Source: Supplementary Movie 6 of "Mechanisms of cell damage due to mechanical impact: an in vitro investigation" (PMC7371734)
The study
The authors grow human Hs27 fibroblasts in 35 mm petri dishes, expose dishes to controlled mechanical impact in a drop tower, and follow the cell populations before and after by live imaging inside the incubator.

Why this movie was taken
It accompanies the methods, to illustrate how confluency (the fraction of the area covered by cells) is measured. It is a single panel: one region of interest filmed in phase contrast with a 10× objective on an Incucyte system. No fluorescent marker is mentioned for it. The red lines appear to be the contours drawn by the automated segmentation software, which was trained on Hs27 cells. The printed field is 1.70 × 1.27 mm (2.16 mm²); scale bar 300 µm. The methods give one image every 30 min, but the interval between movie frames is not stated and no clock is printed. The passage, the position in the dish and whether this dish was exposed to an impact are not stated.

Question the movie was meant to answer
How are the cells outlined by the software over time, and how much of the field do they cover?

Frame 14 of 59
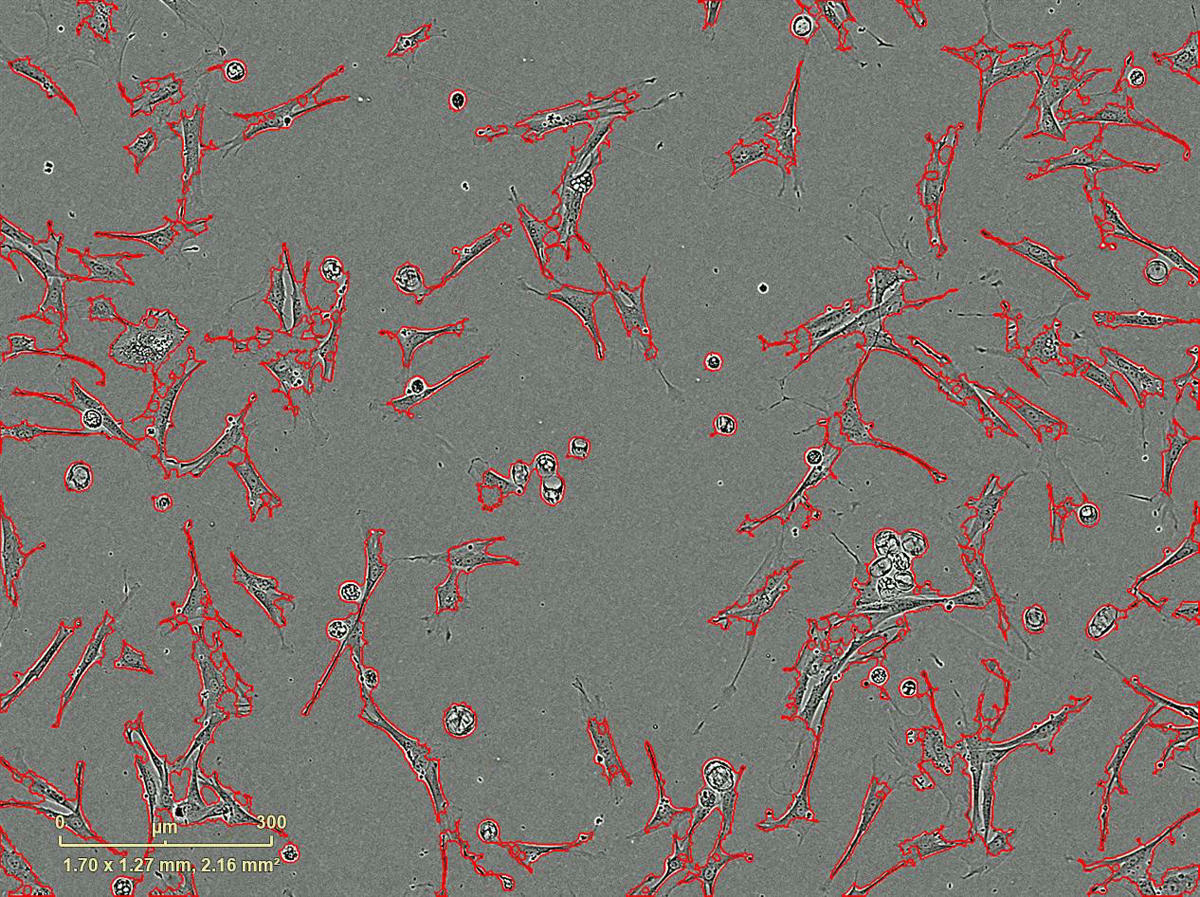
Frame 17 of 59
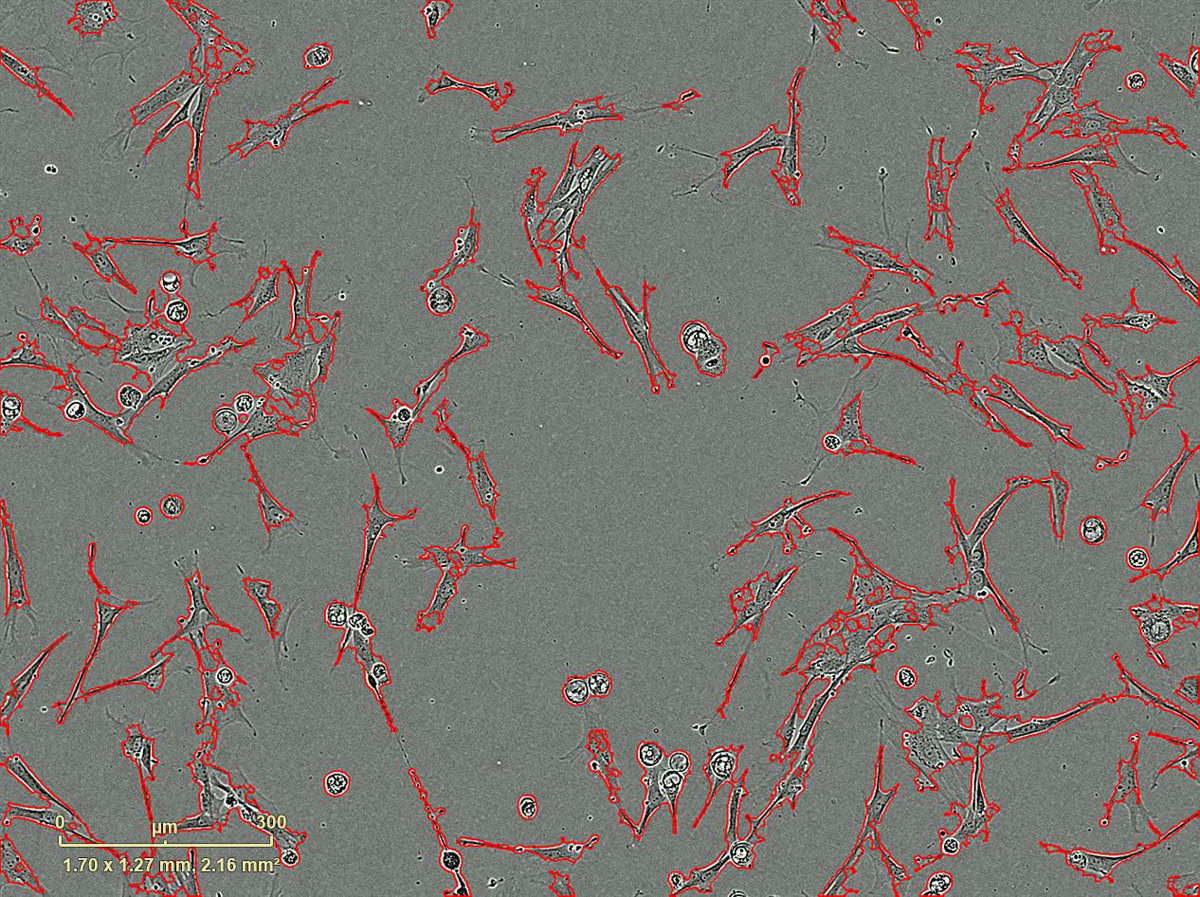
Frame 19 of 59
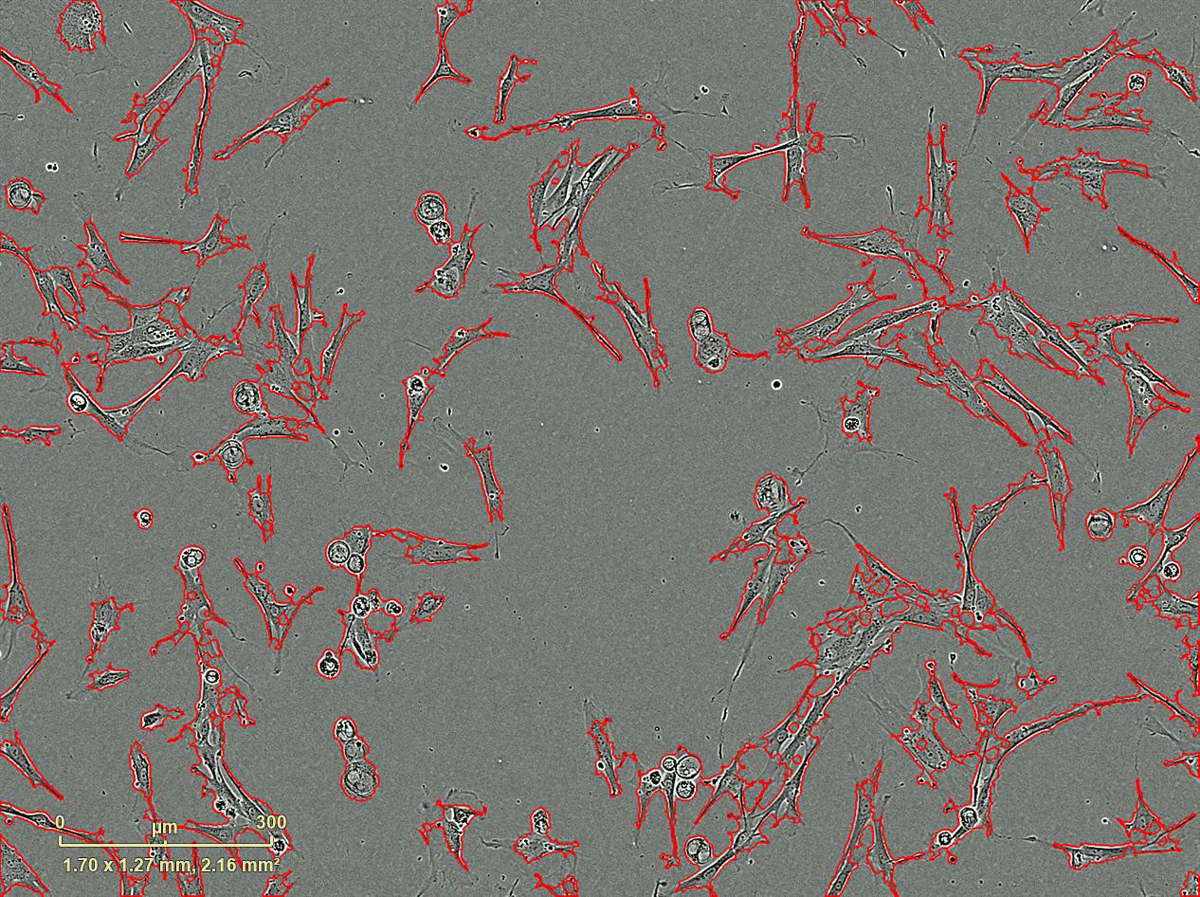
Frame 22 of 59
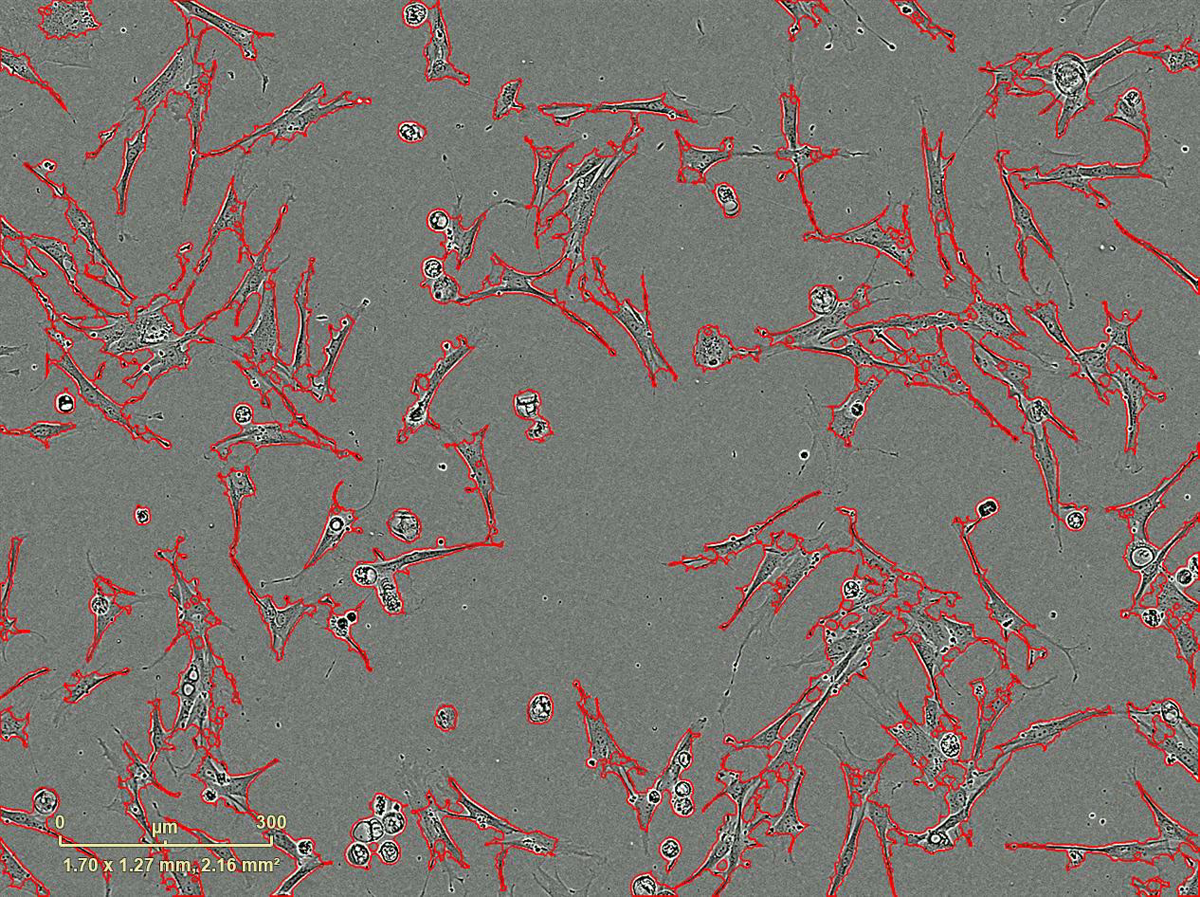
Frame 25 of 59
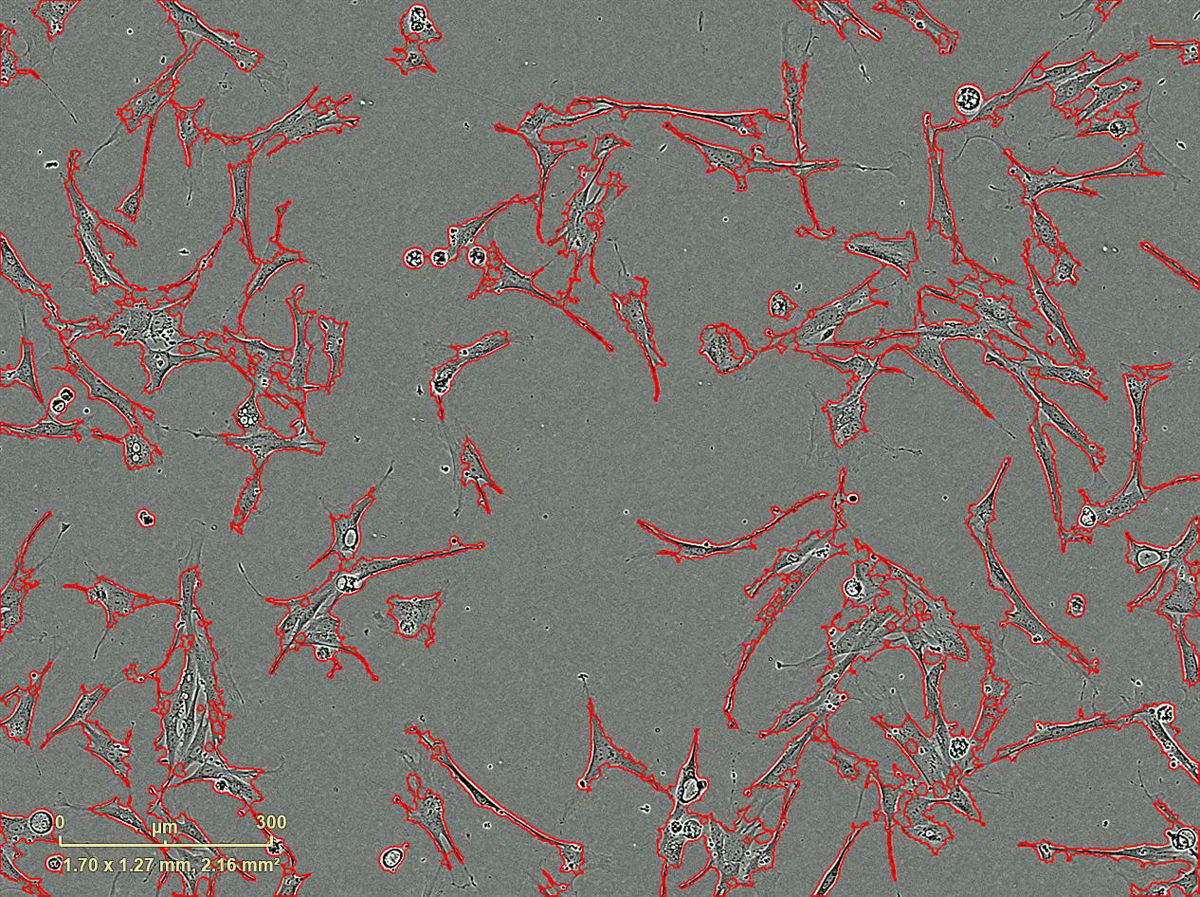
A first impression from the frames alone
A small dark particle glides persistently across bare dish, then stops at the tip of a long cell arm. Seen: a dot much smaller than a rounded cell occupies successive positions on one smooth downward path from frame 16 to 24, about 250 µm in total or roughly 30 µm per image by my estimate. It stops where the tip of a long horizontal arm lies and then moves only a few µm per image. Most free spheres scatter between images, so this directed motion followed by arrest is unusual. Faint unoutlined threads lie near parts of the path. Inference: an unoutlined thin lamella or fibre may have pulled it, it may be a motile cytoplasmic fragment, or slow fluid drift may have ended on a sticky arm. Motile fragments are known in other cells, but nothing here proves it.

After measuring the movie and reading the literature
Small round body drifts, then slows among cells
One dark round body, much smaller than a detached cell, crept steadily across bare dish for hours, was briefly held and later stretched by the tips of two skin cells, and finally came to rest; loosely stuck debris is the likeliest reading, but what pushed it was not shown.

Freshly plated fibroblasts spread in this movie among debris. The first reader noticed one small dark dot gliding down bare dish and stopping at a cell arm. The dot is real: it appears in 9 of 9 images from 16 to 24, net 255 µm, about 36 µm per image, or about 1.2 µm/min at the inferred 30 min interval.

Two tests that would settle its nature, a label and a faster film, cannot be run here. Two others came out against simple accounts. Neighbouring isolated specks did not share its movement, which argues against a uniform current, although few free bodies could be linked. And closeness to cells did not slow it in general: steps were larger near outlines, median 22 µm against 6 µm over the whole track, and it stayed slow for long periods untouched.

The longer track, images 2 to 58, shows more than the reader saw. The dot moves free, sits beside a rounded cell, then creeps 472 µm net with little turning. At image 24 one arm tip holds it; by 29 it is off and creeping slowly. From 37 to 42 a second cell's tip holds and draws it out, and it is left with a tail. It then lies almost still as a lasting ellipse. So the arrest at 24 was real but was one stage, and handling by 2 cells was seen.

What moves it while free is untested. A dark line beside it exceeded chance in 4 of 12 images from 11 to 22 and not in 8, including its longest free steps, so continuous towing is unlikely but brief towing is possible. Self-propulsion would fit its persistence, but it is round with no leading edge while moving.

Movie 2, with a printed 30 min clock, has 1 similar body: still for seven images, then 193 µm net in another direction, then beside cell arms. One of ten shuffled controls also gave a directed track, so this repeat rests partly on viewing.

My reading, about 60%, is a loosely stuck remnant drifting passively with changing grip and handled by fibroblast tips. The track, holding and stretching are seen; composition and force are inferred, and the claim covers these two bodies. The paper uses this movie only for segmentation; its Fig 5c shows PI-stained bodies changing place after impact, without measuring drift. Free floating of unanchored cells is known (PMC6706139). This is a well-documented small case, not a new mechanism.

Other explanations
1. Towed by a thin lamella or fibre, about 20%. For: cell tip visibly draws it at f39-42; a line beside it exceeded chance in 4 of 12 images f11-22; steps were larger near cells. Against: no line in 8 of 12, including its 63 and 47 µm steps (f12-14); 30 min sampling could miss brief contacts.
2. Self-propelled cytoplasmic fragment or small live cell, about 15%. For: persistent direction not shared by neighbours; tails at f29, f32, f43; continued shape change (aspect about 1.5 to 2) at f45-58 after release. Against: round and without leading edge while moving; stationary once elongated; tails follow contact.
3. Uniform flow, tilt or drift of everything, about 4%. Against: isolated specks do not share the vector, many stationary. For: loose speck set had excess matches in a few intervals; other free bodies of its size mostly could not be linked (65 of 82 tracks single images), so flow is not firmly excluded.
4. Different particles mistaken for one, about 1% for f16-24 (9 of 9 images, about 2 similar isolated bodies per field). Identity at f5-11 beside the rounded cell is less certain.

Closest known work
PMC6706139 (opened, passages): unattached cells float freely through a culture dish in live imaging unless held by agarose. Same: unanchored bodies move between images. Differs: Jurkat cells, minutes, no slow creep, no handling by neighbours. What is left as new: one body followed for about 28 h (inferred) through drift, holding by one tip and stretching by another, a description of a case and not a new mechanism. Seen only as abstract openings: PMC5712531, fibroblasts and other non-professional phagocytes engulf apoptotic cells; here no engulfment is seen. PMC4552846, anucleate fragments of Dictyostelium and leukocytes bleb after cutting; only a lead for the motile-fragment rival.

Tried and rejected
My earlier claim that contact with arms slows the body was tested and dropped as a general rule: steps are larger near cells. Template matching failed on visible cases. Static-speck registration found only scale-bar specks, replaced by whole-frame correlation. First speck test was contaminated by cell texture. Rounded floating cells gave too few pairs (9) at f9-24 to decide flow. Automatic tracking after f39 jumped to a thread, redone with tight seeds. Literature searches on convection and motile fragments gave no close match.

